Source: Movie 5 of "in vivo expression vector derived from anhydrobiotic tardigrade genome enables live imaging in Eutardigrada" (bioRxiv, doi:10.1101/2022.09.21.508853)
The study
The authors inject plasmids carrying tardigrade promoters into living tardigrades, electroporate them, and film fluorescent proteins in their cells. One interest is CAHS3, a tardigrade-specific, intrinsically unstructured protein linked to anhydrobiosis (survival of almost complete drying).

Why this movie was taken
To compare a CAHS3 fusion with a fluorescent-protein control in the cytosol of tardigrade cells. The caption lists (A) CAHS3-mEGFP and (B) mEGFP alone. The frames show two side-by-side panels without printed labels; left is presumably A and right B. Green is the mEGFP signal in both: it reports the CAHS3 fusion in A and free mEGFP in B. The species is not stated for this movie, but is probably Ramazzottius varieornatus. Whether the animals were drying, under osmotic stress or untreated is not clearly stated; the discussion suggests dehydration. Playback is 8x speed; no clock or scale bar is visible, and frame interval and microscope are not given.

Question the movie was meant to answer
How does the green signal behave over time inside the cells, and does it differ between CAHS3-mEGFP and mEGFP alone?

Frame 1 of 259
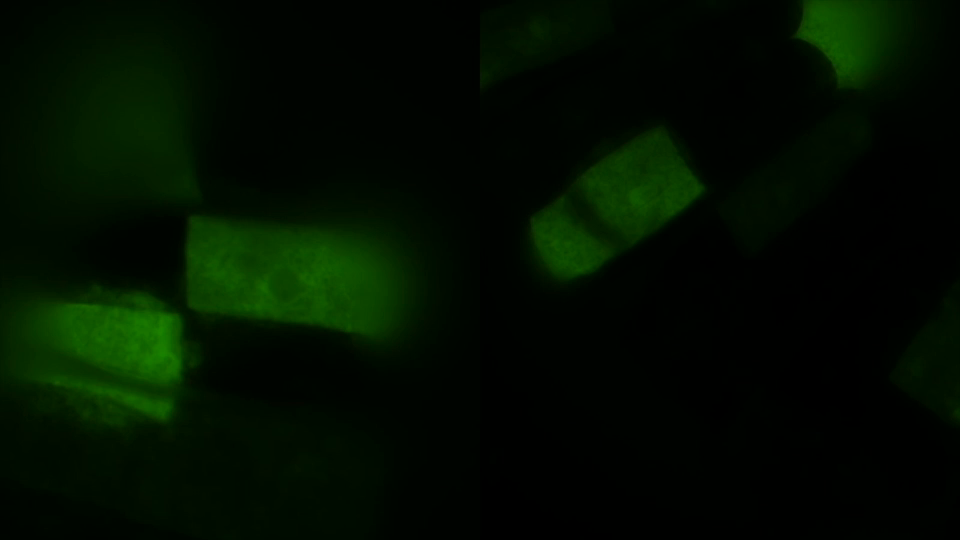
These flat, straight-edged cells are probably tardigrade epidermis, the single layer that secretes the cuticle; in R. varieornatus the CAHS3 promoter works mainly there (PMC11609603). Plasmid delivery by injection and electroporation reaches only some cells, so bright expressing cells lie beside dark neighbours with sharp borders between them, showing that the proteins stay in the cell that made them. In the presumed CAHS3-mEGFP panel the signal reports the fusion; in the other, free mEGFP shows how an inert cytosolic protein spreads. CAHS3 is intrinsically unstructured and, in human cells losing water, condenses reversibly into filaments that stiffen the cell (PMC9592077). The experiment asks whether the fusion reorganises in a living animal while free mEGFP does not.

At this moment both proteins are spread through the cytosol, and the CAHS3 cells hold no obvious filaments or large condensates. Their faint mottling probably marks organelles that exclude the fusion, and a round area about 15% dimmer than its surroundings in one cell is probably its nucleus. Free mEGFP looks similarly diffuse and finely grained, but already fills a small round spot, brighter than the cytosol, in the main cell and in a dimmer one at the field's edge; these are probably nuclei it has entered. Dark bands cross a cell in each panel, perhaps where folds or underlying muscle thin the cytoplasm. The cells therefore appear to be in a dispersed, probably hydrated, starting state.

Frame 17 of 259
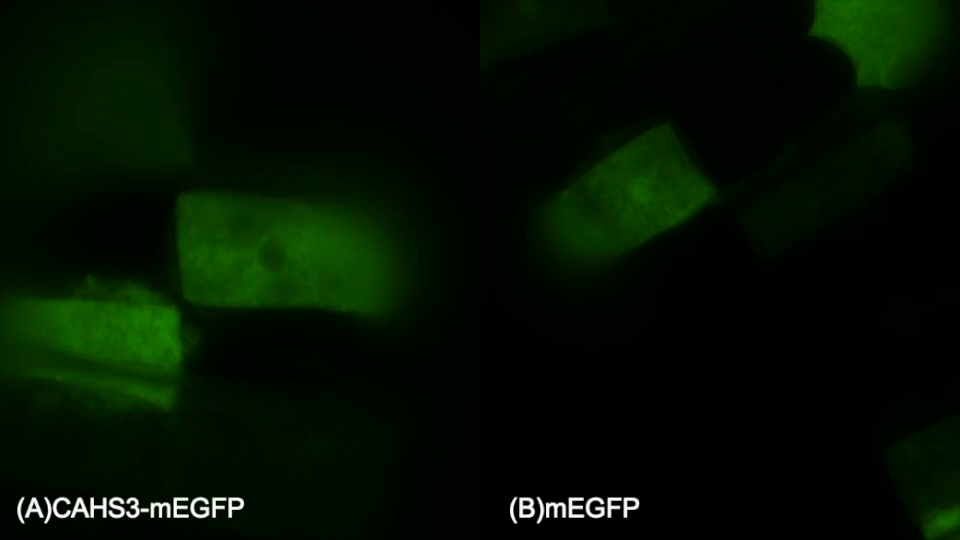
The on-screen labels confirm the panel order, and the difference in protein access to the nucleus becomes plainer. In the CAHS3-mEGFP cell, the presumed nucleus sharpens into a dark, well-defined body, from about 15% to nearly 30% dimmer than its surroundings, so the fusion stays mostly in the cytosol. In the mEGFP cell, the small round spot stays about a quarter brighter than the cytosol, as expected if free mEGFP (about 27 kDa) diffuses through nuclear pores. The fusion may be too large to pass easily, or may be held in the cytosol. Size alone is a weak explanation, because in unstressed human cells CAHS3-GFP also spreads in the cytosol, whereas GFP fusions of CAHS8 and CAHS12 enter the nucleus (PMC9592077). The CAHS3 nucleus probably looks clearer because it came into focus, rather than because CAHS3 was exported.

Neither cell visibly shrinks; the CAHS3 cell even looks about a fifth wider, probably because tissue tilts or stretches as the animal moves. The dark band across the mEGFP cell fades as that end blurs, so it probably reflects posture or depth. Faint strands near the CAHS3 nucleus may be cytoplasm between organelles, and are too weak to call filaments: CAHS3 still appears mostly dispersed.

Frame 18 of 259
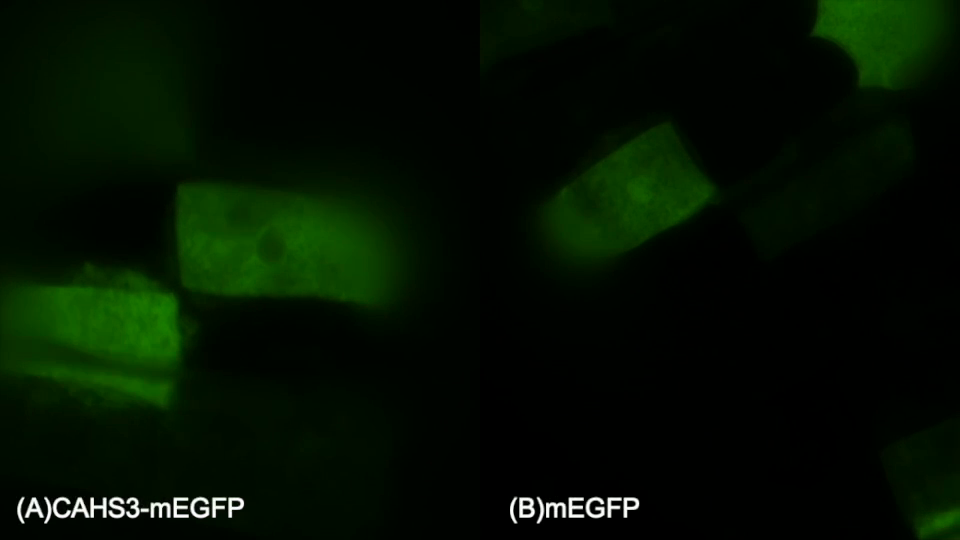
The tissue in the CAHS3-mEGFP animal shifts, while the fusion keeps its distribution. The nucleus-bearing cell moves with almost no change in width. Its neighbour's nearer edge moves about as far, but the dark band follows only about half as far and the far edge hardly moves, so the stretch of cell between edge and band looks wider. That uneven displacement within one frame fits body-wall bending or a fold opening, probably driven by the animal's muscles or a relaxing posture. Water loss or gain would be expected to change cell size more gradually and evenly.

CAHS3 still surrounds a dark nucleus, and a second, fainter dim patch beside it becomes clearer. This is probably an organelle or a thin region coming into focus, since its position was already slightly dim. No filaments or condensates appear. The mEGFP cells hardly move, and their bright presumed nucleus persists, so the nuclear contrast between the two proteins holds through the movement.

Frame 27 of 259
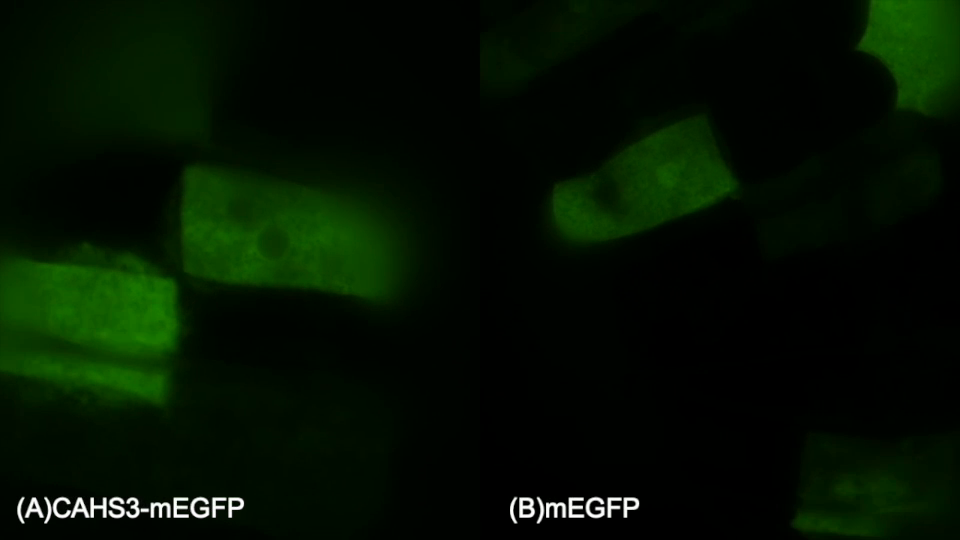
Both animals are still bending, and neither protein reorganises. In the mEGFP animal, the main cell swings to a new angle and its far end comes into focus, making the cell look longer. The dark band across it returns as a compact patch beside an inward-curved edge. This supports the earlier reading that posture and depth control its appearance: a fold or muscle attachment probably dents or thins the cytoplasm there, although a large organelle excluding mEGFP could also look dark. A neighbouring cell moves further into view as the body shifts. The presumed nucleus stays brighter than the cytosol, though less crisply.

CAHS3 still surrounds its dark nucleus, and the adjacent dim patch persists, so it is probably a real organelle or thin region. Late in the interval, the neighbouring cell's near edge moves outward again while its dark band barely follows, fitting further opening of the fold. Its mottling softens, probably through defocus, and no filaments or condensates appear.

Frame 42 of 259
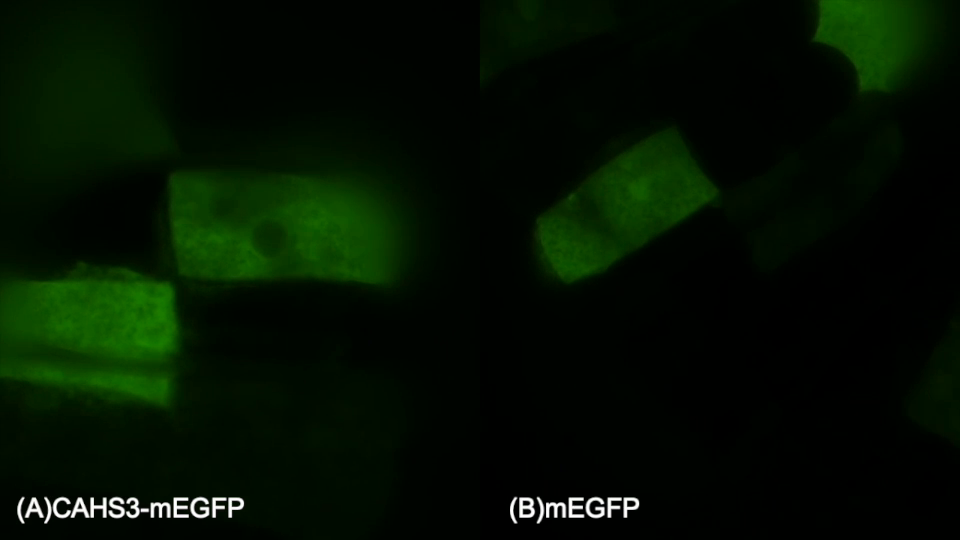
The mEGFP animal keeps bending, and its main cell changes outline while free mEGFP stays dispersed. As the cell swings to a steeper angle, its dented edge straightens and the compact dark patch spreads into an oblique band across the cell. This link favours a fold or a pull from attached muscle over a large organelle, which should keep its shape. A few tiny bright specks stand out on the edge beside the band, probably granules or cytoplasm seen edge-on. Because they occur in the control, specks alone would not show CAHS3 condensing. The presumed nucleus remains brighter than the cytosol.

The CAHS3 animal turns only slightly. In the neighbouring cell, the near edge moves back toward its dark band, so the fold's earlier opening partly reverses, again fitting posture rather than steady swelling or shrinkage. The CAHS3 nucleus becomes the darkest seen so far, about 35% dimmer than the cytosol around it, with the adjacent dim patch still beside it. Both this and the sharper mottling probably reflect better focus; no filaments are evident.

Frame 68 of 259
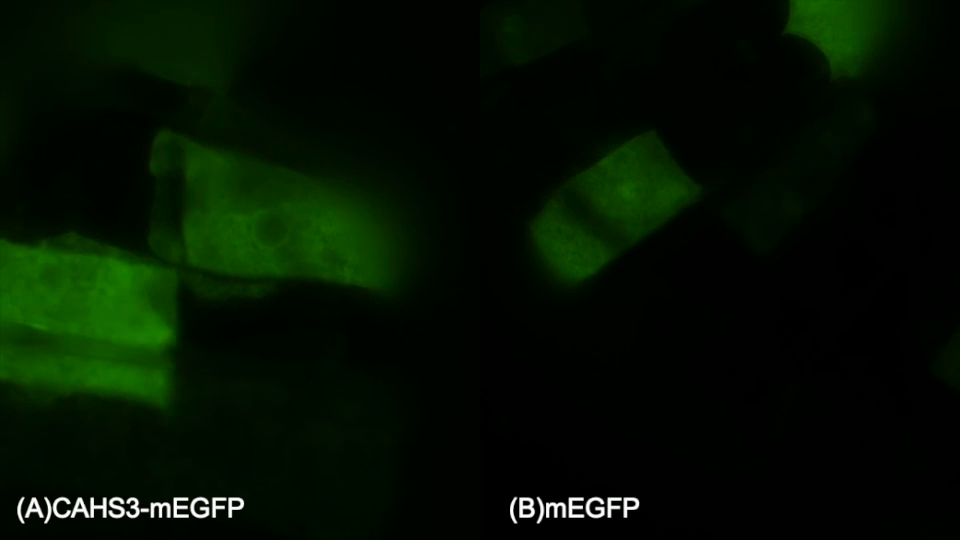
The CAHS3-mEGFP animal refolds its body wall over about ten frames after a quiet stretch, and the fusion follows the deforming cells without clearly condensing. A dim strip of CAHS3-containing cytoplasm widens beyond the dark line at the end of the nucleus-bearing cell and becomes beaded, and a flap appears beyond its lower border. The strip was only a faint rim before, so cytoplasm probably continues under or around a fold; it could also belong to adjoining cells. Some straight edges I took as cell borders may therefore be creases.

The neighbouring cell brightens by nearly a tenth, loses its fine mottling and gains a rounded dark patch at its end that persists to this frame, while the nucleus-bearing cell hardly changes in brightness. A change confined to the folding cell fits tilt and focus better than new protein or water loss, although early wrinkling from dehydration cannot be excluded. The dark nucleus loses some contrast but keeps a clear outline; faint strands around it are still not convincing filaments.

In the mEGFP animal, the main cell shifts slightly and its band sharpens, while mEGFP stays diffuse and its presumed nucleus bright. In the dim cell beside it, a round spot now stands clearly above the cytosol, probably a nucleus that free mEGFP has entered there too.

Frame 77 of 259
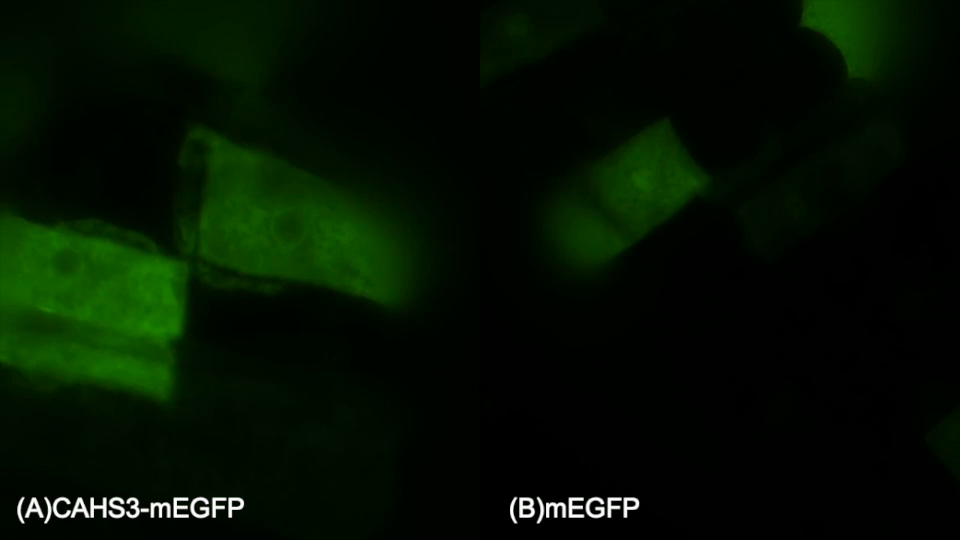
A second CAHS3-mEGFP cell now shows nuclear exclusion: in the neighbouring cell a faint round dimness sharpens into a distinct dark body, probably its nucleus, and then holds steady. The cell's fine mottling returns at the same time and the rounded dark patch at its end shrinks to a narrow edge, so the earlier smooth look was mostly tilt and defocus. Two cells excluding the fusion makes this more likely a property of the protein than of one cell.

The folds keep rearranging. The dim strip beside the first cell narrows and fades, while a thin flap along the neighbour's border lifts into a looped rim, probably cytoplasm at a creased cell edge. These rims follow cell margins, so I would not call them CAHS3 filaments; continued wrinkling from water loss remains possible, but neither cell clearly shrinks.

In the mEGFP animal, one end of the main cell sinks out of focus as the body tilts, and its presumed nucleus stays bright, with mEGFP still dispersed.

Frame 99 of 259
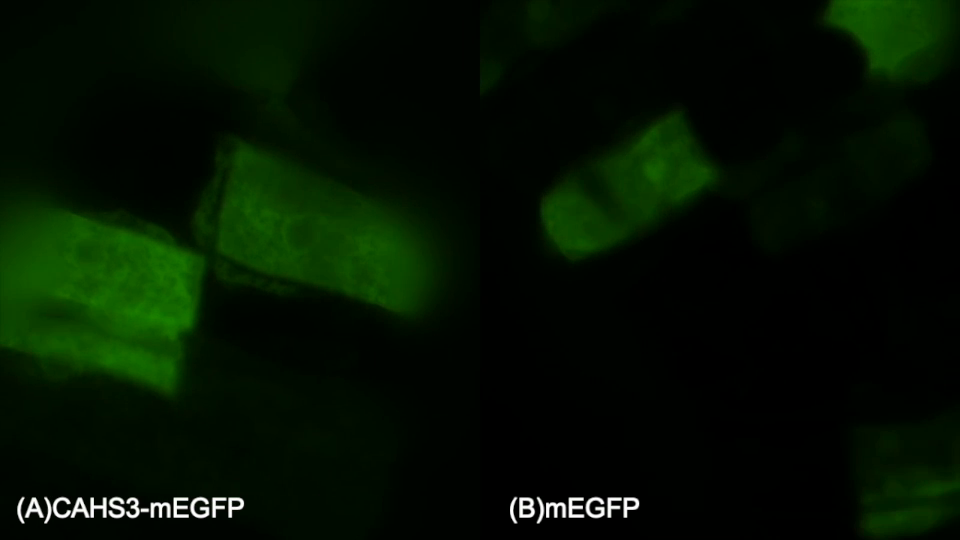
The CAHS3-mEGFP cells keep the fusion in their cytosol as the body wall shifts, and mottling returns to the neighbour without exceeding its starting level. The nucleus-bearing cell's texture hardly changes, so a new mesh is not assembling there. Its dark nucleus loses a little contrast but stays outlined by a thin rim slightly brighter than the cytosol, probably perinuclear cytoplasm or fusion near the nuclear envelope. The neighbour's nucleus stays dark at first, then fades to a faint patch over a few frames as small dark gaps sharpen around it. CAHS3 has probably not entered that nucleus; the focal plane more likely moved above or below it, since the outer end of this cell blurs at the same time. The gaps are probably organelles excluding the fusion. In drying tardigrades, free mEGFP alone can look mesh-like, which its observers attribute to vesicles and cell compaction (PMC10691207), so such texture would not by itself identify a CAHS3 network. The strips along the cell margins become grainier and draw closer to the cells as the folds keep shifting, without clear cell shrinkage.

In the mEGFP animal, body movement brings the main cell's far end back into focus and another expressing cell into view. That cell's bright stripes probably mark folds, so linear signal alone does not indicate CAHS3 filaments, and it too holds a round bright spot, probably its nucleus. The main cell's mEGFP remains diffuse.

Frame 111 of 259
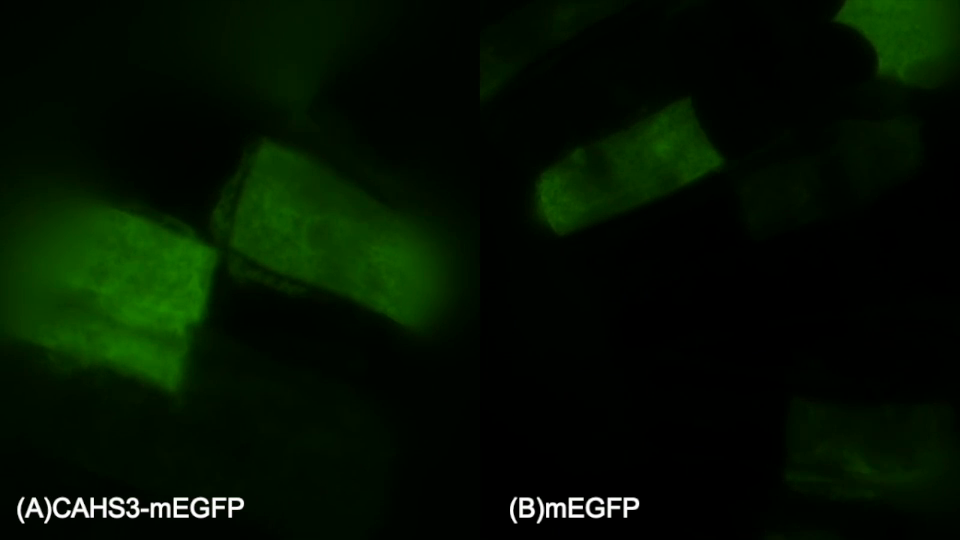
The mottled CAHS3 texture does not develop into a network. As the CAHS3-mEGFP animal keeps slowly bending, the fine gaps soften slightly in the nucleus-bearing cell, and the neighbour's outer half blurs while mottling survives at its inner end. Texture that follows focus fits organelles excluding a dispersed protein better than assembling filaments, which should persist or strengthen, although blur could hide fine ones. The neighbour's nucleus is now barely discernible, probably for the same reason; the other cell's remains modestly darker than the cytosol, still outlined by its brighter rim. The marginal strips stay with the turning cells, and the neighbour's dark band fades, as a shifting fold would.

In the mEGFP animal, the main cell narrows progressively, by about an eighth, but keeps its length while swinging to a shallower angle. This one-sided change suggests the cell is rolling or being compressed by body movement, though some water loss is possible. Its cytoplasm is at least as grainy as that of the CAHS3 cells, so graininess alone is not evidence of condensation. The striped cell slides further into view and its stripes dim to thin lines, supporting folds over fixed filaments.

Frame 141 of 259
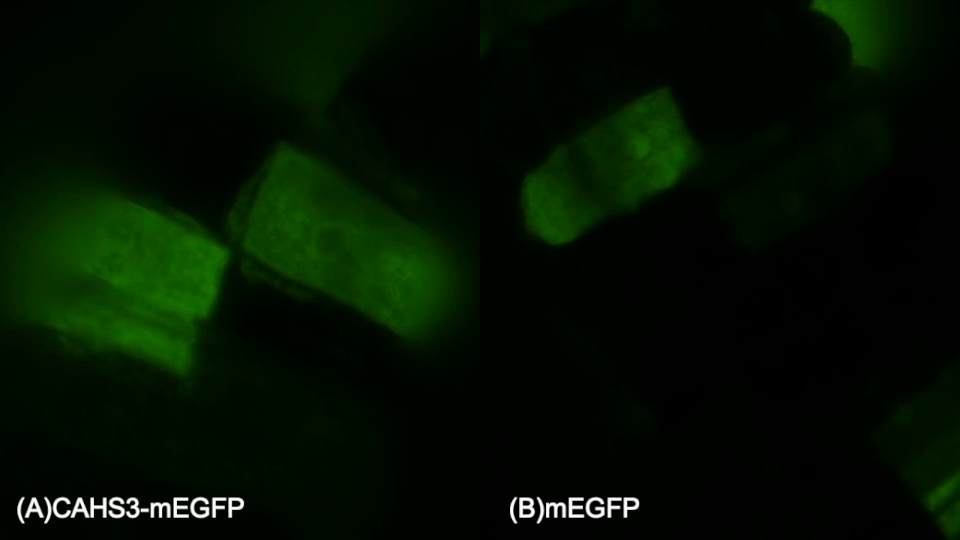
The mEGFP animal's main cell narrows to about three-quarters of its earlier width, bends at its far end, then broadens fully again within about eight frames. This reversal makes rolling or compression by body movement more likely than the water loss I left open. As its face turns back into view, the presumed nucleus is again a round spot brighter than the cytosol, and the dark band again crosses the whole cell. One long edge becomes scalloped where the band meets it, fitting a crease or a pull from attached muscle. The striped cell's lines brighten, then the cell swings partly out of view, again as folds would. Its own round spot stays about 30% brighter than its cytosol, so free mEGFP appears to enter the nucleus there too, and remains dispersed elsewhere.

The CAHS3-mEGFP cells shift only slightly. In the nucleus-bearing cell, the dark nucleus first fades a little further and then becomes clearer again, supporting a focus change rather than CAHS3 entry. The neighbour's single dark band resolves into narrower, roughly parallel creases, so its body wall is probably folding more tightly. Wrinkling from drying remains possible, but CAHS3 forms no convincing filaments.

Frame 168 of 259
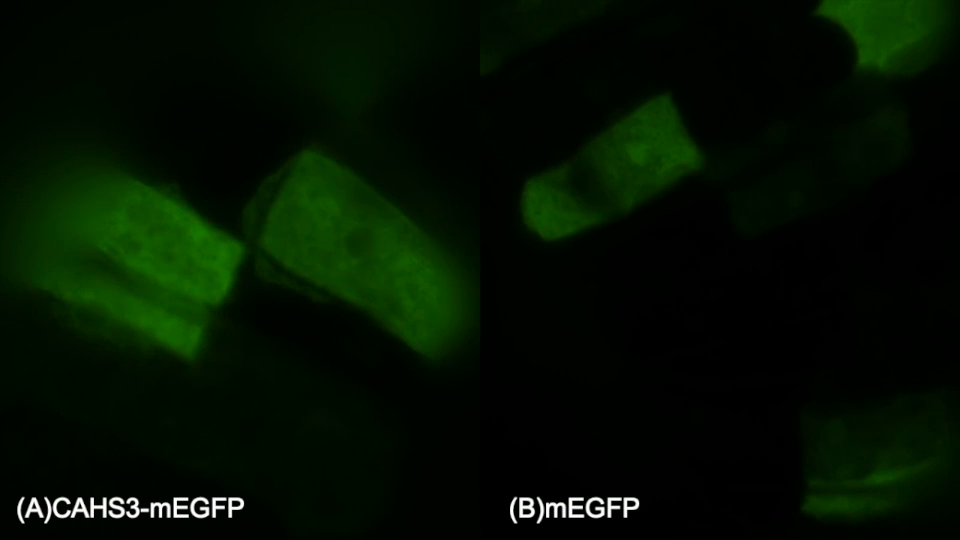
Body movement brings excluded compartments into clearer view in both CAHS3-mEGFP cells, and the fusion stays dispersed around them. In the nucleus-bearing cell, the dark nucleus sharpens while the cytoplasm around it looks smoother. In the neighbour, the presumed nucleus re-emerges first, followed by several smaller rounded dim patches. These are probably organelles or storage bodies excluding CAHS3, so roundness alone does not identify a nucleus, and spaces between condensing protein are a weaker alternative. Electron microscopy of hydrated R. varieornatus shows epidermal cells with many pigmented vesicles and lipid droplets (PMC11156355), either of which would suit.

The neighbour's parallel creases merge back into one broad dark trough, so the tighter folding I described was a passing configuration rather than progressive wrinkling. Its end narrows slightly, which tilt or modest water loss could explain.

In the mEGFP animal, the main cell narrows again and its band contracts to a compact patch, probably as it rolls. The striped cell turns and slides partly out of view, then swings fully back and its edge stripes brighten, as folds would. Free mEGFP stays diffuse and its presumed nucleus bright.

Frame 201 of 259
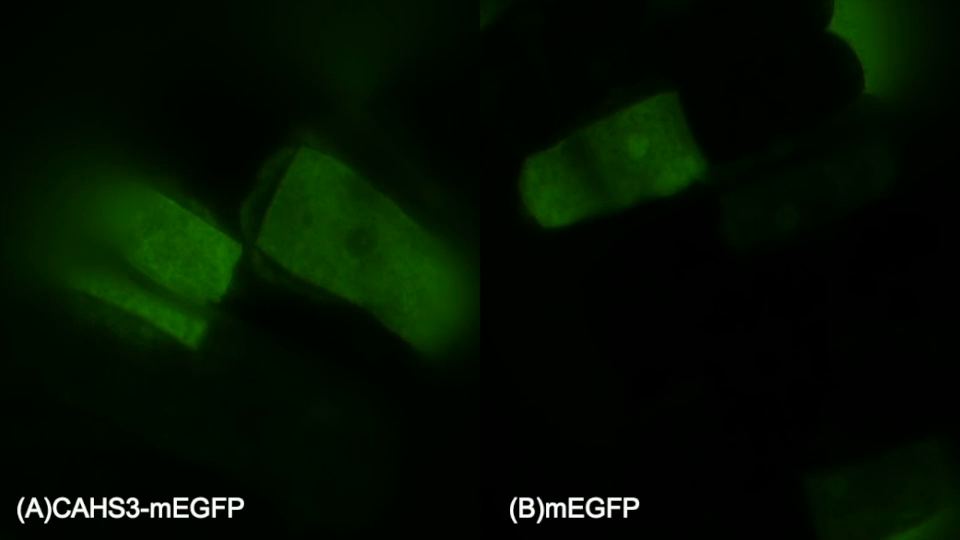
The mEGFP animal's main cell narrows and dents further, then broadens over a few frames and stays broad, its compact dark patch spreading back into a full band. Such quick re-expansion again favours rolling or compression over drying. Its long edge later turns wavy, probably from creasing, while mEGFP stays dispersed and the striped cell swings largely out of view. The main cell's nucleus looks crisp, and the dim cell beside it keeps a round spot well above its own cytosol, so nuclear entry by free mEGFP persists in cells with strong and weak expression alike.

In the CAHS3-mEGFP animal, both cells blur together for a few frames and the neighbour's end bulges, as a focus change or a shift of the whole tissue in depth would look. When they sharpen, the nucleus-bearing cell's dark nucleus is faint at first and then crisper, with a slightly brighter centre that could be nucleolar or overlying cytoplasm. In the neighbour, the rounded dim patches have given way to a fine mesh. A different depth probably explains this, although early CAHS3 assembly would look similar. The strip beyond its trough is thinner, so tilt or modest shrinkage is possible, but no distinct filaments appear.

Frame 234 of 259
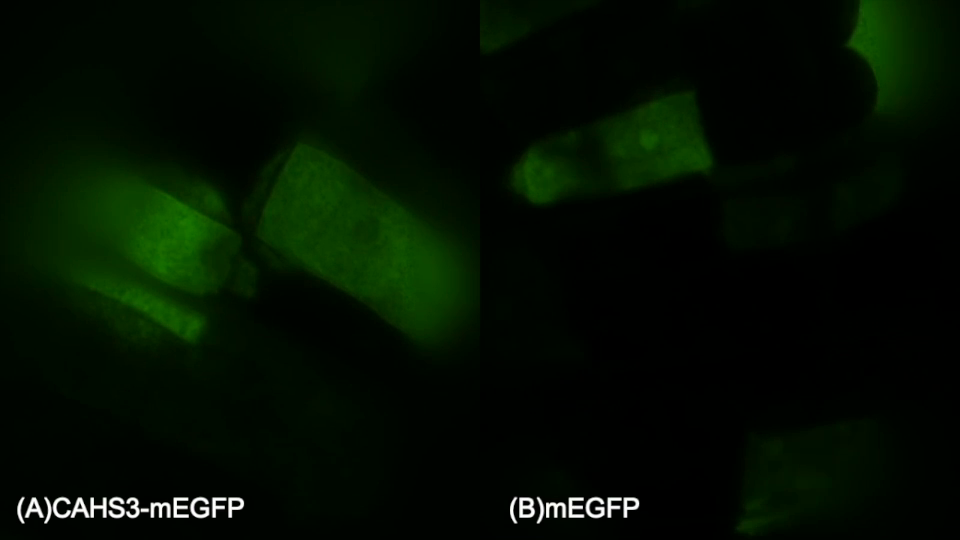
The mEGFP animal's main cell narrows again, from its far end inward, while free mEGFP stays dispersed. It holds its shape at first, then its dark band deepens, the outline pinches beside it and the far end tapers to a stepped tip. The nucleus stays round, crisp and similar in size, so this looks more like local folding or rolling than whole-cell water loss, although modest drying is possible. A dark gap also opens across the dim neighbouring cell, and the striped cell swings back into view, as a wider body-wall movement would produce.

In the CAHS3-mEGFP animal, the neighbour's end abruptly regains the rounded dark patch and small marginal flaps seen in an earlier fold change. This recurrence favours a reversible crease, perhaps where muscle attaches, over new CAHS3 exclusion. The other cell's dark nucleus fades to a vague patch as finer mottling appears, probably another depth shift. CAHS3 still forms no distinct filaments, though fine assembly could be hidden.

